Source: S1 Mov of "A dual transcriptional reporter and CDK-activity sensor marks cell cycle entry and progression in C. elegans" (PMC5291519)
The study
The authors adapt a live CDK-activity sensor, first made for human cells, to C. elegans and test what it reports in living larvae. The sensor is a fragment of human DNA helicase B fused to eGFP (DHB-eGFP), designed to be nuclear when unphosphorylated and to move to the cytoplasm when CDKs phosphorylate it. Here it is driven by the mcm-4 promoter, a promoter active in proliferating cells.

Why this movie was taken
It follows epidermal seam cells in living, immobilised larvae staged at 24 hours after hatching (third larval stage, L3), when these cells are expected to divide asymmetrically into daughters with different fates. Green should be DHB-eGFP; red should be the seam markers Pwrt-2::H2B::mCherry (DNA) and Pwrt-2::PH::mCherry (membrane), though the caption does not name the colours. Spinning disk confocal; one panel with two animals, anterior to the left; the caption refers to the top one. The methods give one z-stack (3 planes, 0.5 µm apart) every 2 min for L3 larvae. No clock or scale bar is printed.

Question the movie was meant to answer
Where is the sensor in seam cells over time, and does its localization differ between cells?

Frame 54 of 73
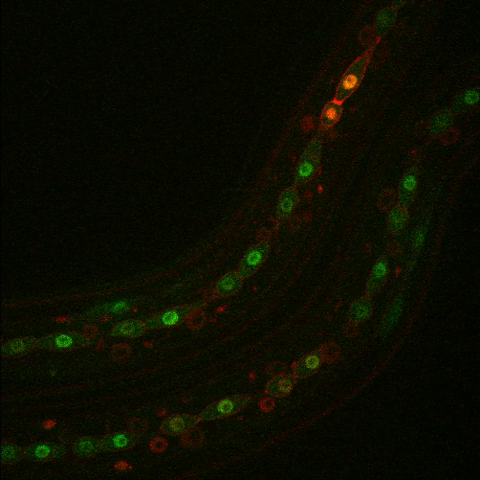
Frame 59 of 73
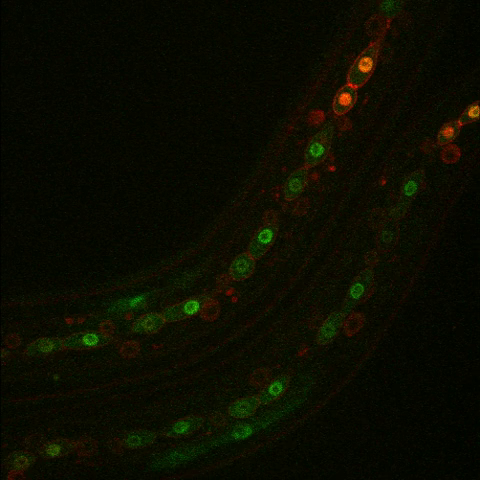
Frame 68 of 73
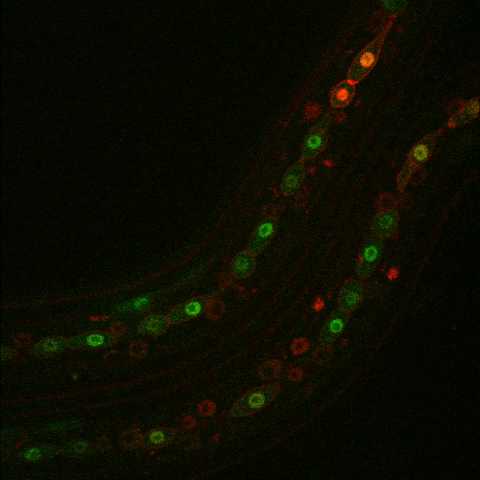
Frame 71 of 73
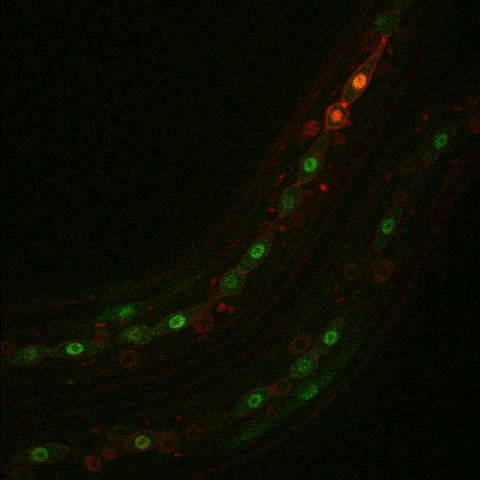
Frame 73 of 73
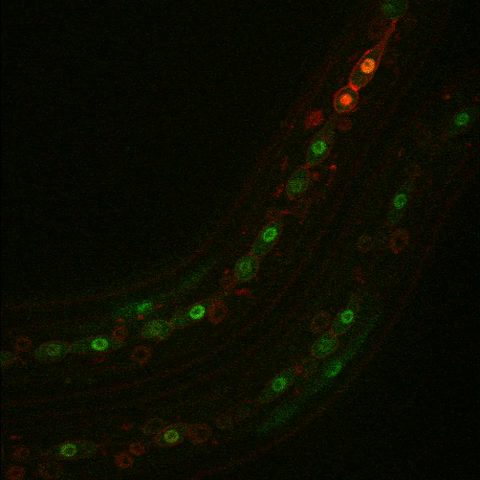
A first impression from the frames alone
Sensor leaves an anterior daughter in two steps: the cell body empties first and a sensor-positive nucleus briefly remains. At frame 58 the anterior cell has a sensor-filled body. At frame 59 its probable match is a faint sensor-positive nucleus with almost no cell body, and at frame 60 this is gone. A second anterior daughter has a filled body at frame 64, is a bodiless faint nucleus at frame 66 and is absent by frame 70. The posterior sisters keep bright nuclei. CDK-driven export would fill the cytoplasm, so emptying of the body first argues for fusion with hyp7. Cytoplasm would mix within about one interval, and the nucleus would then drain by export or turnover. If so, DHB-eGFP doubles as a fusion clock and a readout of nuclear exit rate. The animal slides between these frames, so cells are matched by row order and by the sensor-positive patch beside the row.

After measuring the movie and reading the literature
Fusing skin cells lose their sensor within minutes
In young worm skin, cells at the stage when they normally join a giant neighbour lose a green sensor within minutes (8 of 8 followed), but in only 2 of the 7 caught midway was the cell body clearly empty while the nucleus still glowed.

What cannot be tested comes first. Neither movie has a junction marker, a fusion mutant or frames closer than 2 min, so fusion is inferred and the route by which sensor leaves the nucleus is unknown. The claimed order, body before nucleus, was tested and holds clearly in 2 of 7 cells.

Seam cells divide in the third larval stage; the anterior daughter replicates its DNA and then joins the hyp7 syncytium. I straightened the lower animal's row and followed pairs by landmarks. Half of the first reader's observation is a tracking error: the full cell at frame 58 is not the faint nucleus at 59 but the next pair forward, which stays full until 65.

The other half stands for two cells. One has body and nucleus at frame 65, a nucleus with almost no body at 66 (22 versus 4 grey levels) and nothing clear at 67. The other, first seen at 59, looks the same and is gone at 60. Intact anterior daughters have a cytoplasm-to-nucleus ratio of 0.47, range 0.33-0.60, in 29 measurements; these two have 0.18 and 0.14. Simple dimming with measured noise would give such values with p = 0.002 and 0.009, though small changes in where the cell centre is placed weaken this.

Five transitions speak against a general rule. Two more in this animal keep normal ratios (0.31 and 0.46; p = 0.33 and 0.51). In S2 Mov three anterior cells lose sensor within one or two intervals, but none falls below its own earlier range (0.30, 0.47, 0.61). An eighth loss was not caught midway.

The rapid loss itself is solid: 8 of 8 followed cells, in two animals, while a neighbouring unfused anterior cell in each animal and the posterior sisters keep their signal. In 5 of 8 the red histone-marked nucleus stays in place as green falls, so these did not simply leave focus; in the other three, including both clear body-first cells, red is too weak to say. In S2 the outlined cell becomes a bare nucleus. The younger upper animal of S1 Mov, about 128 min past its marked anaphase at the end, shows no loss.

Fusion with hyp7 fits best. The same laboratory later gave 2-2.5 h after division as the usual time, and mixing of a cytoplasmic marker is an established fusion readout. CDK-driven export would fill the body instead. The source paper draws the fusion but, in the text read and in Figs 1-3, S1 and S2 Figs, does not describe how the sensor disappears. What is left as new is small: the time course of loss, and a possible empty-body frame in two cells of one animal. Use as a nuclear exit clock is untested.

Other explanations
1. Body and nucleus fade together and the dimmer body falls under noise first (about 40% for the 2 clear cells; preferred for the other 5). For: ratios unchanged in the other 5. Against: p = 0.002 and 0.009 in P2.a and P1.a, softened by sensitivity to centre position and by picking from several cells.

2. Focus or tilt (about 4% for the losses overall): sisters stay sharp, and the red nucleus remains in 5 of 8. A slight tilt could still thin the body signal in P1.a and P2.a, and this was not excluded; it is part of the doubt about their order.

3. Mismatched cells as the animal slides (proven for 58 to 59; about 3% for the rest): landmark order holds at 59-67 and 70-73. Frames 68-69 show the row apparently reversed and were not used for timing.

4. CDK-driven export (below 2%): would fill the cytoplasm; here total signal is lost.

5. Regulated degradation or promoter shut-off (about 4%): cannot be excluded without a mutant, but must remove a protein in minutes that lasts in sisters, and does not predict the change in membrane outline.

6. Death or extrusion (below 2%): the red nucleus remains round in the row in the 5 cells where it can be seen.

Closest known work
Nearest: PMC6899014 (passages read; overlapping laboratory). It defines the onset of differentiation by fusion of anterior daughters with the hypodermis 2-2.5 h after asymmetric division. Same: cells and event. Left as new: only the time course of sensor loss and the possible empty-body frame in 2 cells.

PMC4723337 (passages read): uses mixing of diffuse YFP as the readout of hypodermal fusion in embryos, with junction clearance as a second step. Same: content mixing marks fusion. Differs: no nucleus-versus-cytoplasm comparison in the passages read.

PMC8105389 (passages read): EFF-1 is required; anterior daughters fail to fuse in eff-1 mutants.

PMC5612239 (passages read): cites Yang et al. 2017 on larval seam/hyp7 fusion; that paper did not come up in my searches and was not opened.

PMC7880687 (keyword passages read): later DHB sensor in C. elegans; no use as a fusion readout found.

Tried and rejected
- The first reader's match of frame 58 to 59: different cells.
- My earlier reading of the S2 right pair as a probable body-first case: withdrawn, its ratio at loss (0.30) equals that one frame earlier.
- The S1 half of a check returned no values because of a coordinate error; corrected in a check.
- Frames 68-69 for timing: row apparently reversed.
- The lower animal before frame 53 as the same row: the off-row cell switches side between 52 and 53, so another flank is probably seen.
- Automatic centring at P1 f60/61 and P2 f67/71 locked onto neighbouring red rings; those red values were not used, and green absence was checked by eye.
- Cytoplasm rings include neighbouring cells on one side in some pairs, which can hide emptying (P6.a, S2 left); flanks are given separately.
- No decay constant fitted: one intermediate point per cell.

